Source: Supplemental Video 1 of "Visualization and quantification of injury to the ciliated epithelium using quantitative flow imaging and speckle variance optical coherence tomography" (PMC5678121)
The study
The authors use optical coherence tomography (OCT) to examine injury to ciliated surfaces, in the skin of Xenopus tropicalis embryos and in mouse trachea. Embryo skin carries scattered multiciliated cells. Tracer particles are followed to measure fluid flow, before and after a scalpel wound or a chemical treatment.

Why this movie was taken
It is the recording made before the scalpel wound, for comparison with the same embryo afterwards. The caption and file order identify it as pre-injury; no label in the frames confirms this. The embryo (stage 33-36) is anaesthetised with benzocaine in dilute Ringer solution. A single greyscale panel shows an OCT cross-section: the embryo's body lies below, fluid above. Brightness is the OCT signal, with no fluorescent marker. The small bright spots in the fluid are 10 µm polystyrene tracer beads. Individual cilia cannot be resolved. 100 frames; frame interval not stated. Scale bar 1 mm.

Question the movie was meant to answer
How, if at all, do tracer beads move in the fluid around the embryo before wounding, and does this differ with position along the body and distance from its surface?

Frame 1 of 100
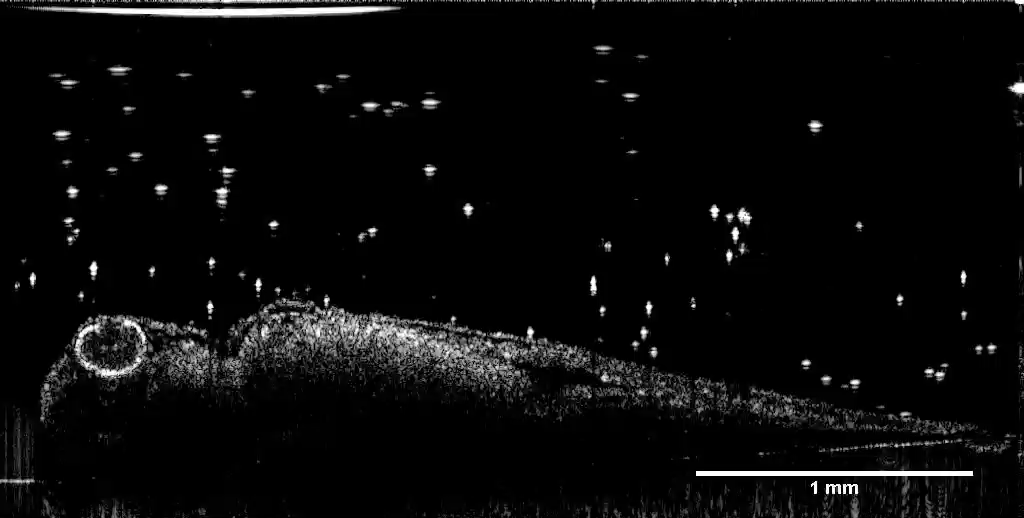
The embryo is a *Xenopus tropicalis* tailbud whose skin works as a fluid pump. In other work, sparse multiciliated cells, each with one to several hundred motile cilia, sit among mucus-secreting goblet cells, ionocytes and small secretory cells, and drive a homogeneous head-to-tail flow (PMC7616087, PMC4741028). Benzocaine blocks the voltage-gated sodium channels that nerve and muscle need to twitch, but ciliary dynein motors run on ATP, so beating should continue in a still embryo. The experiment uses beads to ask how fast that pump moves fluid along the body and how far its drag reaches, giving a baseline for the wound.

Here the embryo lies with its head at one end, marked by the strongly scattering ring that is probably the eye's pigmented layer, then a notch, the bulky, probably yolk-rich trunk, and a thin tapering tail. The eye sits just under the uppermost skin, so the embryo probably rests on its side and the section samples flow over the flank rather than the back. The skin outline looks unbroken apart from the notch, which fits the normal contour between head and trunk. Beads are suspended from roughly a millimetre above the embryo down to its surface, so both near-skin and distant fluid can be sampled. A single frame cannot show whether the cilia are moving them.

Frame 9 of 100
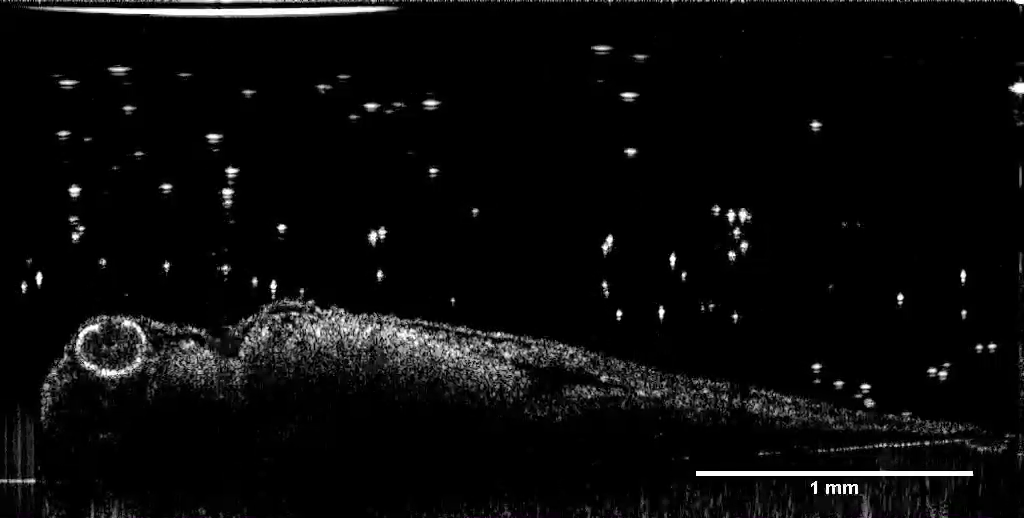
The skin is now driving fluid from head to tail, with the strongest flow next to the epithelium. Over these eight intervals, beads just above the head and trunk travel roughly 45-70 µm tailward; one skimming the trunk crest about 30 µm from the skin covers about 87 µm, and one almost touching the posterior trunk covers about 15-20 µm in a single interval. Beads at middle heights move about 15-40 µm, while the uppermost barely shift, and those high above the posterior body edge headward by 4-7 µm.

This gradient fits viscous coupling: beating cilia push the nearest water, which drags the layers above. Uniform drift or settling would not favour the skin this way. Cilia are therefore the probable motor, although their beating is not seen, and the steady body outline argues against muscle twitching.

Flow also follows anatomy. Beads rise slightly over the eye, sink toward the notch and descend along the posterior trunk. Near the tail, low beads still advance about 40-50 µm, but those well above the tip are almost still, rising only 3-5 µm, so the pumping reaches them weakly. Beads that vanish have probably left the imaging plane; nothing shows the skin capturing them.

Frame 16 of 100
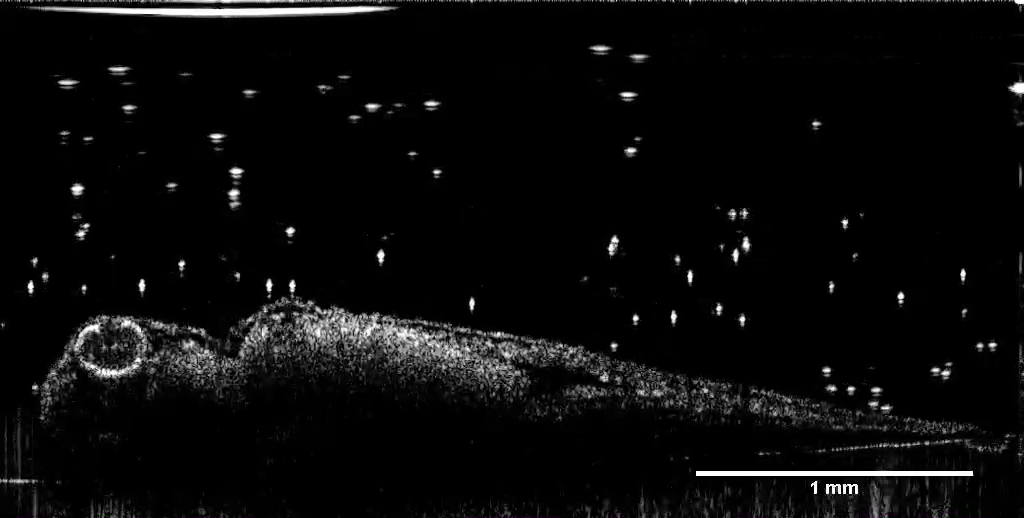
The skin keeps up a steady tailward pump, as expected if many multiciliated cells beat out of phase and their strokes average into continuous flow. Over these seven intervals, beads just above the trunk advance about 45-70 µm, with no obvious pause or reversal, at rates close to those before. The body outline stays fixed, so muscle is still an unlikely source.

The drive again looks concentrated at the epithelium. A bead nearly touching the front trunk crest moves roughly 15 µm per interval before it is lost, versus about 7-10 µm for beads slightly higher. Mid-height beads over the head-trunk boundary cover only 10-30 µm in total.

Position matters too. Fluid ahead of the face creeps toward the embryo (about 25 µm), probably drawn in to replace what the skin sweeps away. Low beads over the anterior tail cover about 40 µm, but those beside the tip barely move. A few high beads may shift slightly headward, too little to establish return flow.

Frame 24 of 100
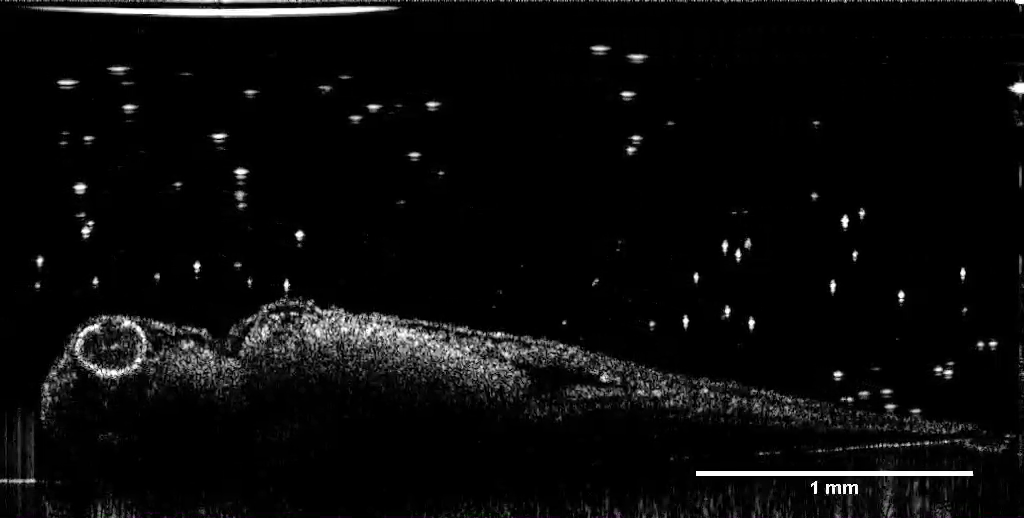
The skin pumps on at its earlier pace, and beads low over the posterior tail show that its drive persists there in a thin layer. The bead nearest the tail skin, about 45-60 µm away, moves roughly 8-9 µm per interval before it fades and another appears farther tailward; its neighbour covers about 60 µm in eight intervals and slightly higher ones about 40-50 µm. Beads well above the tip creep upward by only 4-6 µm, so the tail skin, or the stream arriving from the trunk, probably moves only a thin fluid layer.

Over the front of the embryo, flow follows the skin's contour: two beads climb about 25-30 µm while passing the eye, one behind travels level, and another sinks toward the notch, each advancing about 40-55 µm. Over the trunk, beads near the crest cover about 8-10 µm per interval, the higher one only about 4, while the uppermost stay put. That fits drag fading away from beating cilia. Several trunk beads dim and vanish in open fluid, probably crossing out of the imaging plane.

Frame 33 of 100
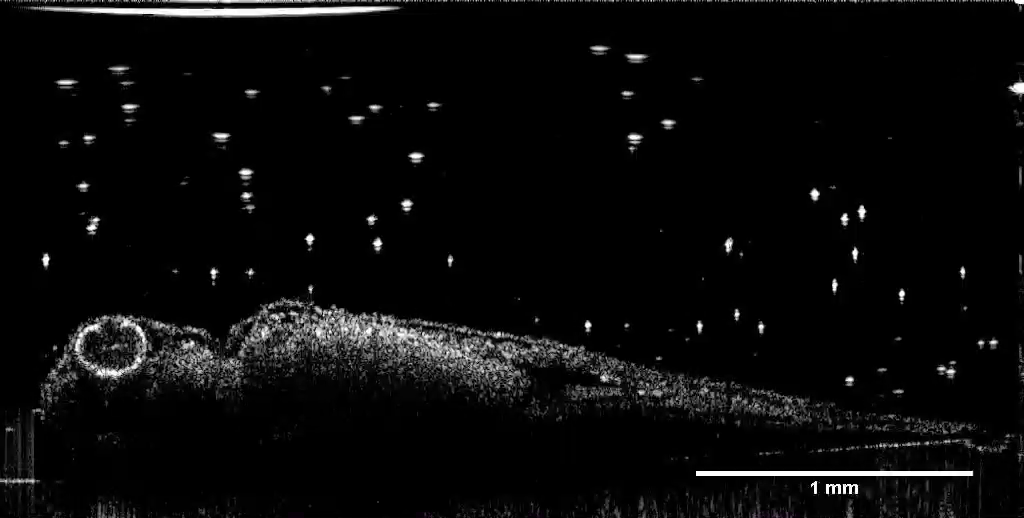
The skin keeps pumping tailward at about the same rate: over nine intervals the bead above the trunk crest advances about 85 µm, a higher one about 37 µm, and mid-height beads above them only about 8-30 µm. Beads within about 35 µm of the trunk flank move roughly 12-15 µm per interval while following the skin, which again places the drive at the epithelium. Low beads over the posterior trunk cover about 50-90 µm, but those beside and above the tail tip barely move.

Water is also drawn in at the face. Two beads appear one after the other close to the lower face and climb toward the front of the head at about 5-7 µm per interval, faster than the higher bead (about 22 µm in total), as if captured by the thin layer that the head skin drives.

Several beads brighten over the trunk while the crest bead fades. They are probably crossing the imaging plane, so the flow likely has a sideways component that this section cannot measure. If the flank faces up, that component would run between back and belly.

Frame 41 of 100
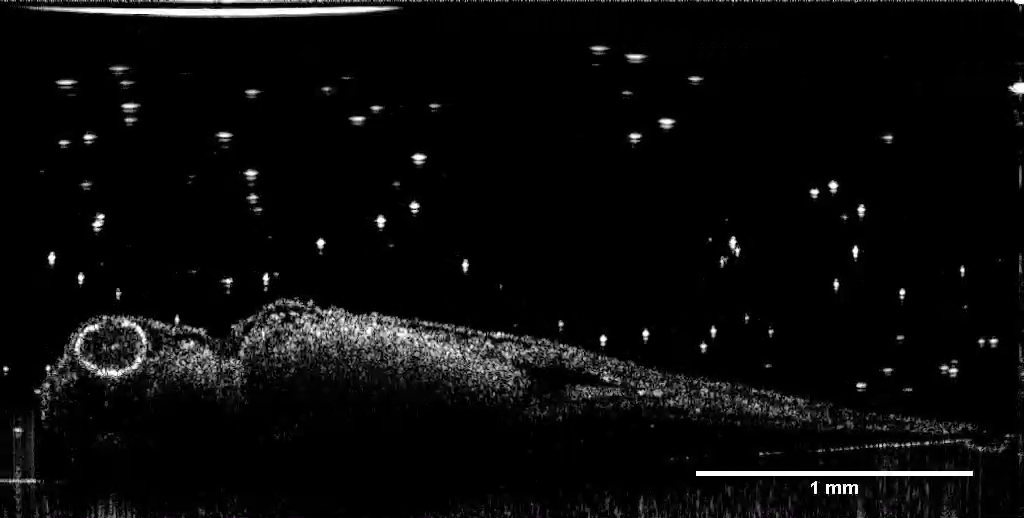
The skin's tailward pump is unchanged and also draws water in from above. Over the trunk, one bead advances about 55 µm and sinks 18; where the trunk passes into the tail, another advances about 45 and sinks 41. Both paths are steeper than the skin beneath, so the beads approach the epithelium. Simple settling is unlikely, because beads above the tail tip rise by 4-6 µm. Probably, cilia accelerate the near-skin layer or carry it around the body, and fluid from above replaces it.

Three beads sink about 25-35 µm over the head-trunk notch, while others above the eye rise as they move tailward; one only about 30 µm from the head skin passes the eye at about 11 µm per interval. The bead nearest the trunk skin ahead of the tail covers about 88 µm at the same pace. Beads grazing the trunk appear and fade within a few frames, with no sign of lasting attachment.

High beads above the anterior tail shift headward by about 7 µm at most, a weak hint of slow return flow.

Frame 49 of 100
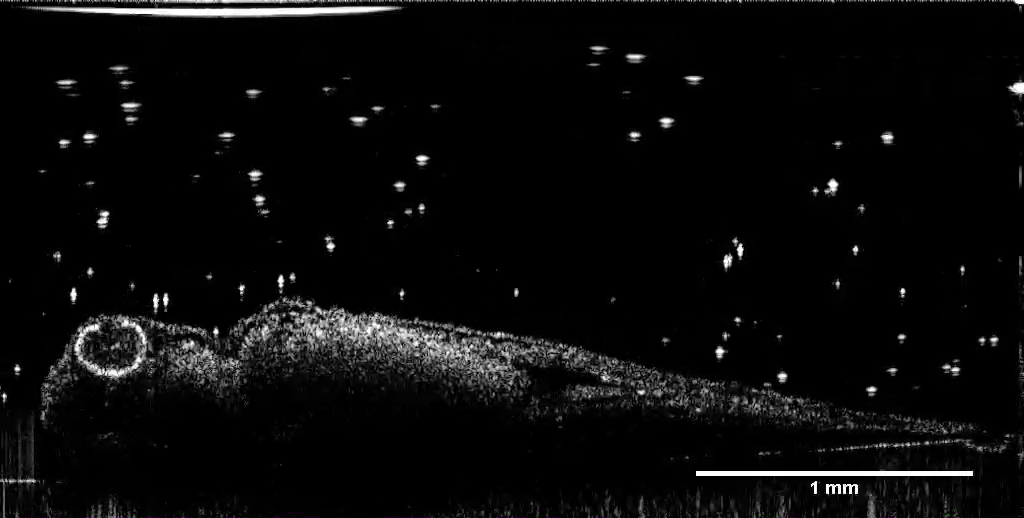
The skin is sustaining the same tailward pump, and it is clearest over the head. Water is still drawn toward the face, with a bead level with the lower face approaching by about 40 µm. Beads above the front of the head then rise 15-30 µm as they move 30-50 µm tailward. Two neighbouring beads behind the eye brighten and advance together at about 6-7 µm per interval, keeping their spacing, as expected in smooth laminar flow. They climb 20-30 µm where the skin beneath slopes down, so the stream lifts away from the head here instead of following the contour.

Beads touching the head skin flicker in and out within a frame or two, so their speed cannot be tracked. One that can be followed at the front edge of the notch moves only about 4-5 µm per interval, which suggests that the recess shelters fluid.

Over the trunk, low beads cover about 45-70 µm and higher ones about 10-35. One low over the posterior tail moves about 39 µm while those above the tip barely shift, again indicating a thin driven layer.

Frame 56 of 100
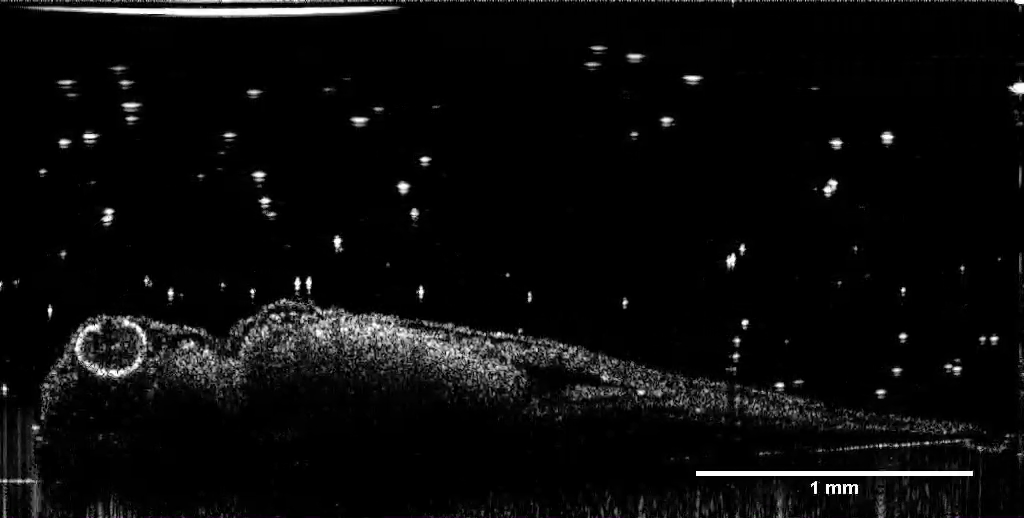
The skin keeps pumping at its earlier pace, and a near-vertical series of beads over the anterior tail now shows how quickly its drive fades. Roughly 105, 165 and 230 µm from the epithelium, beads advance about 58, 41 and 26 µm over seven intervals. Beads above 400 µm move only about 10 µm, as viscous drag from a thin ciliated surface would produce. Near the tip, the lowest bead covers about 33 µm and one slightly higher about 15, while those well above only creep upward by a few micrometres.

Two beads rounding the trunk crest advance together by about 60 µm. Behind the eye, beads rise about 20 µm while moving tailward, yet one nearer the notch sinks about 30, so the stream probably arches between head and trunk.

Small bright spots linger against the lower face for about five frames. Slow water beneath the head or sticky mucus could hold beads there, but their arrival cannot be tracked.

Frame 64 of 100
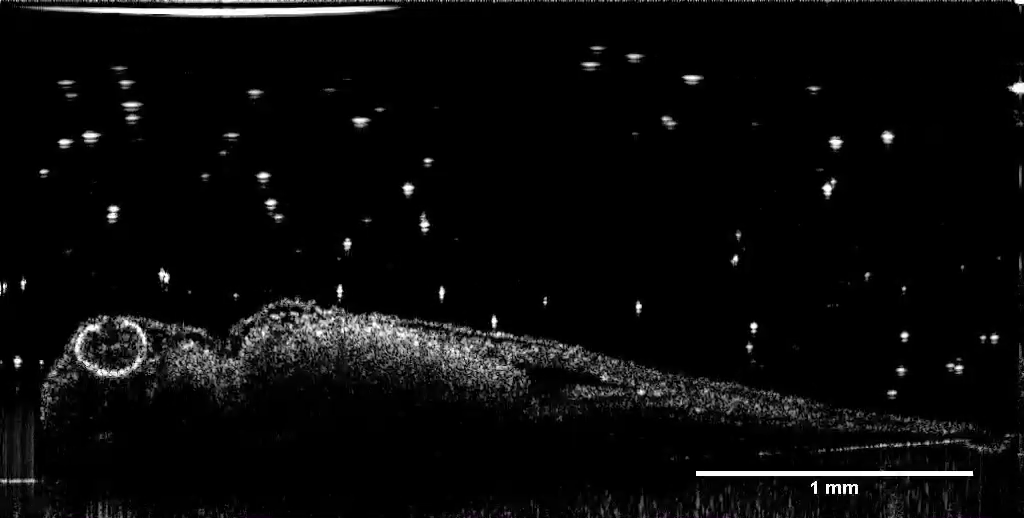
The skin keeps its tailward pump steady, and comparing beads at matched heights now shows that it carries less fluid near the tail tip than over the trunk. Roughly 90-100 µm from the trunk epithelium a bead advances about 75 µm in eight intervals; at a similar distance near the tip, one advances about 41. About 200 µm from the posterior trunk, fluid still moves about 49 µm, whereas near the tip motion falls to about 16 at 175 µm and 6 at 300. At these distances the tail's driven layer is both thinner and slower. The narrow tail probably offers less ciliated surface to drag water, though fewer or less aligned cilia would also fit.

The head skin still draws fluid in: beads level with the lower face approach at about 5-6 µm per interval. Over the notch, one sinks about 38 µm while advancing about 47. The paired crest beads fade, and the bead that brightens behind them cannot be securely linked to either.

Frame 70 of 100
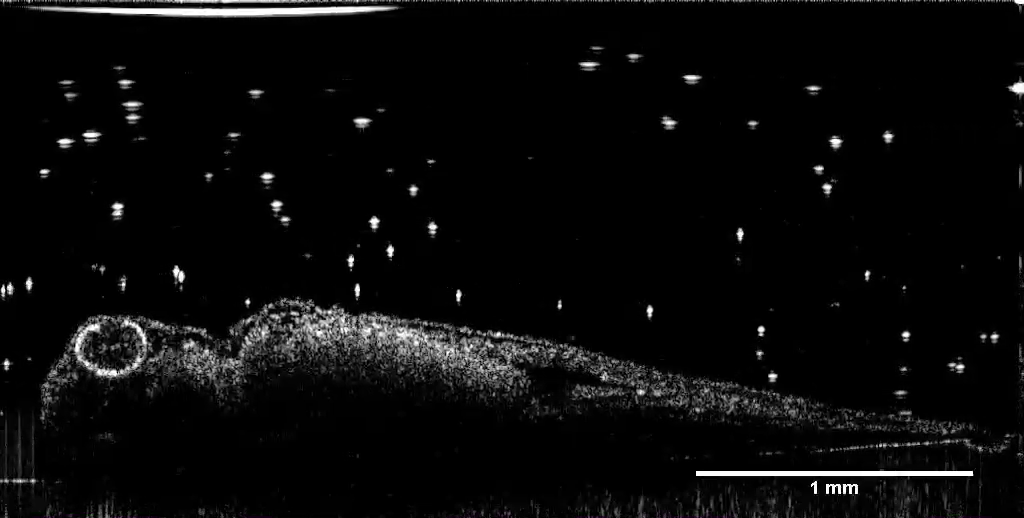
The skin keeps pumping tailward at its earlier rate, and a fresh set of beads behind the trunk crest repeats the drag profile seen over the anterior tail. Roughly 70, 175, 235 and 330 µm above the epithelium, beads advance about 10, 7, 6 and 4 µm per interval. This smooth decline again points to a motor at the skin, probably the cilia.

At least three of these beads brighten as they move, while one among them fades yet keeps advancing. They are probably crossing the imaging plane, so the cilia may also drive fluid across the flank, at a speed this section cannot measure.

The pair behind the eye travels level for about 50 µm, while a bead lower over the notch advances about 45 and sinks 20: only the lower fluid dips with the skin. A bead still nears the face (about 22 µm). High beads above the posterior trunk and anterior tail shift only 0-8 µm in this interval, but always headward overall: each has drifted roughly 18-29 µm since it was first seen, so a slow return flow far from the skin is now likely.

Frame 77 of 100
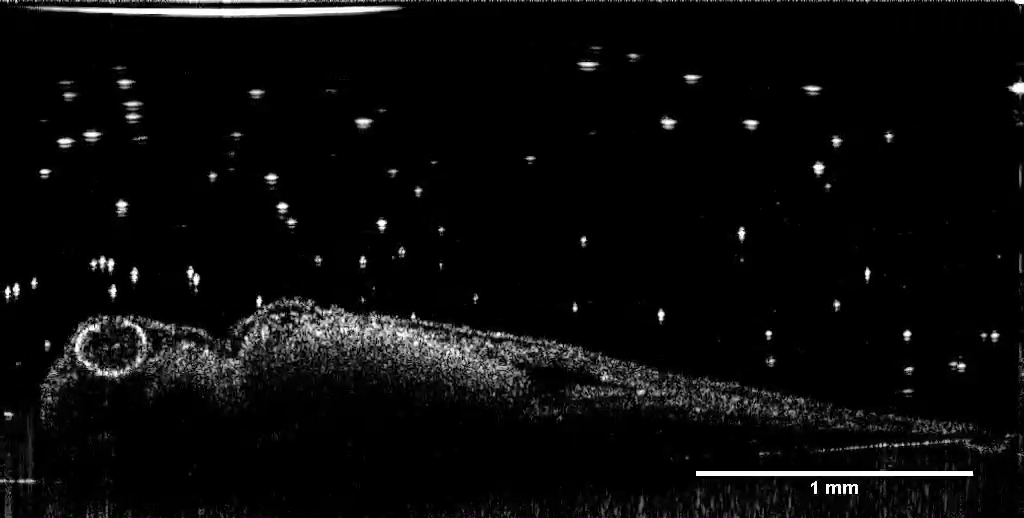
The skin is still pumping steadily, and beads over the head now show the stream building up along it. At similar heights, roughly 150-180 µm from the epithelium, beads over the eye advance about 4 µm per interval while the pair behind the eye advances about 7. Each further patch of ciliated skin probably adds drag to passing water, though a narrowing or sideways-moving stream could also speed it up. The eye beads brighten as they drift and rise slightly, so they are probably entering the plane.

A bead grazing the trunk just behind the crest travels about 12 µm per interval for six intervals, against about 8 and 6 for beads higher above it. It rises about 12 µm as the skin slopes away and dims without stopping: the epithelium drives it without capturing it. Another moves onto the crest front more slowly, about 6 per interval, perhaps slowed by the sheltered notch.

Inflow at the face (about 15-25 µm) and the near-still fluid above the tail tip are unchanged.

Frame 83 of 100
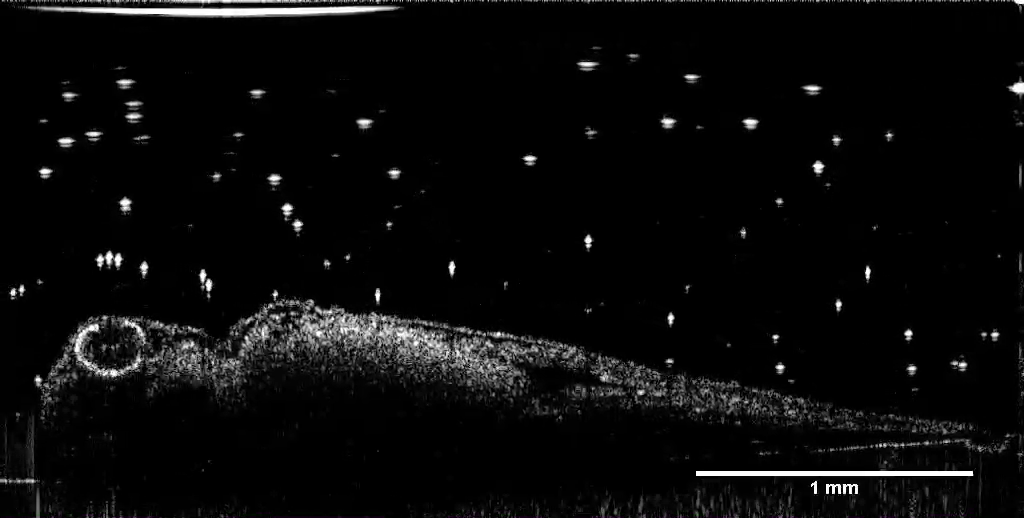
The skin keeps pumping steadily, and beads around the notch now show how the stream crosses it. The pair behind the eye, level until recently, advances about 45 µm in six intervals and sinks 15-20, so flow at that height dips too, only farther back than I implied at frame 70. The bead climbing the crest front speeds up from about 6 to 9-10 µm per interval as it leaves the notch. That fits slow, sheltered fluid in the recess giving way to water driven by the exposed trunk skin, probably aided by the stream narrowing over the crest.

Over the eye, three beads advance about 25 µm and rise 15, while one just behind covers about 37, again suggesting build-up along the head.

Well above the posterior body, two beads brighten and another fades with almost no tailward shift. If they are crossing the plane, fluid I called near-still may be moving slowly sideways.

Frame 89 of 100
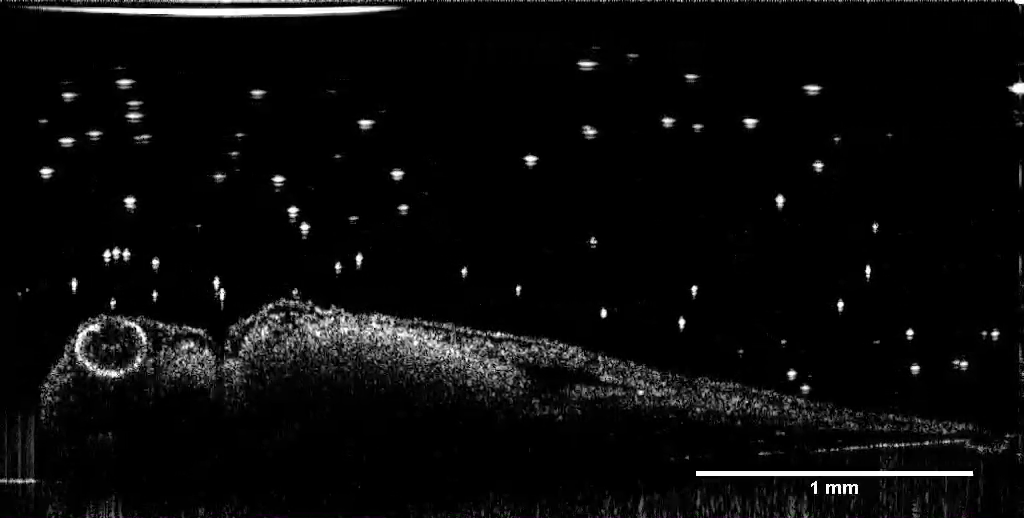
The skin's tailward pump stays steady, and the bead on the trunk crest confirms that fluid speeds up on leaving the notch. Having climbed at about 6, then 9-10 µm per interval, it now crosses the top at roughly 12, matching the bead that grazed the skin behind the crest at frame 77. The pair behind the eye advances about 50 µm and sinks 25-35 toward the notch, slightly faster and steeper than before, while the three eye beads cover only about 26 and rise 16-19. Flow therefore still builds up along the head.

Over the posterior trunk, a bead about 130-150 µm from the epithelium advances roughly 55 µm, and one about 375 µm away only 18, again placing the drive at the skin.

Beads far above the posterior body brighten or dim with almost no tailward shift, strengthening the case for slow sideways flow there. Whether cilia drive it or weak convection does cannot be told from this section.

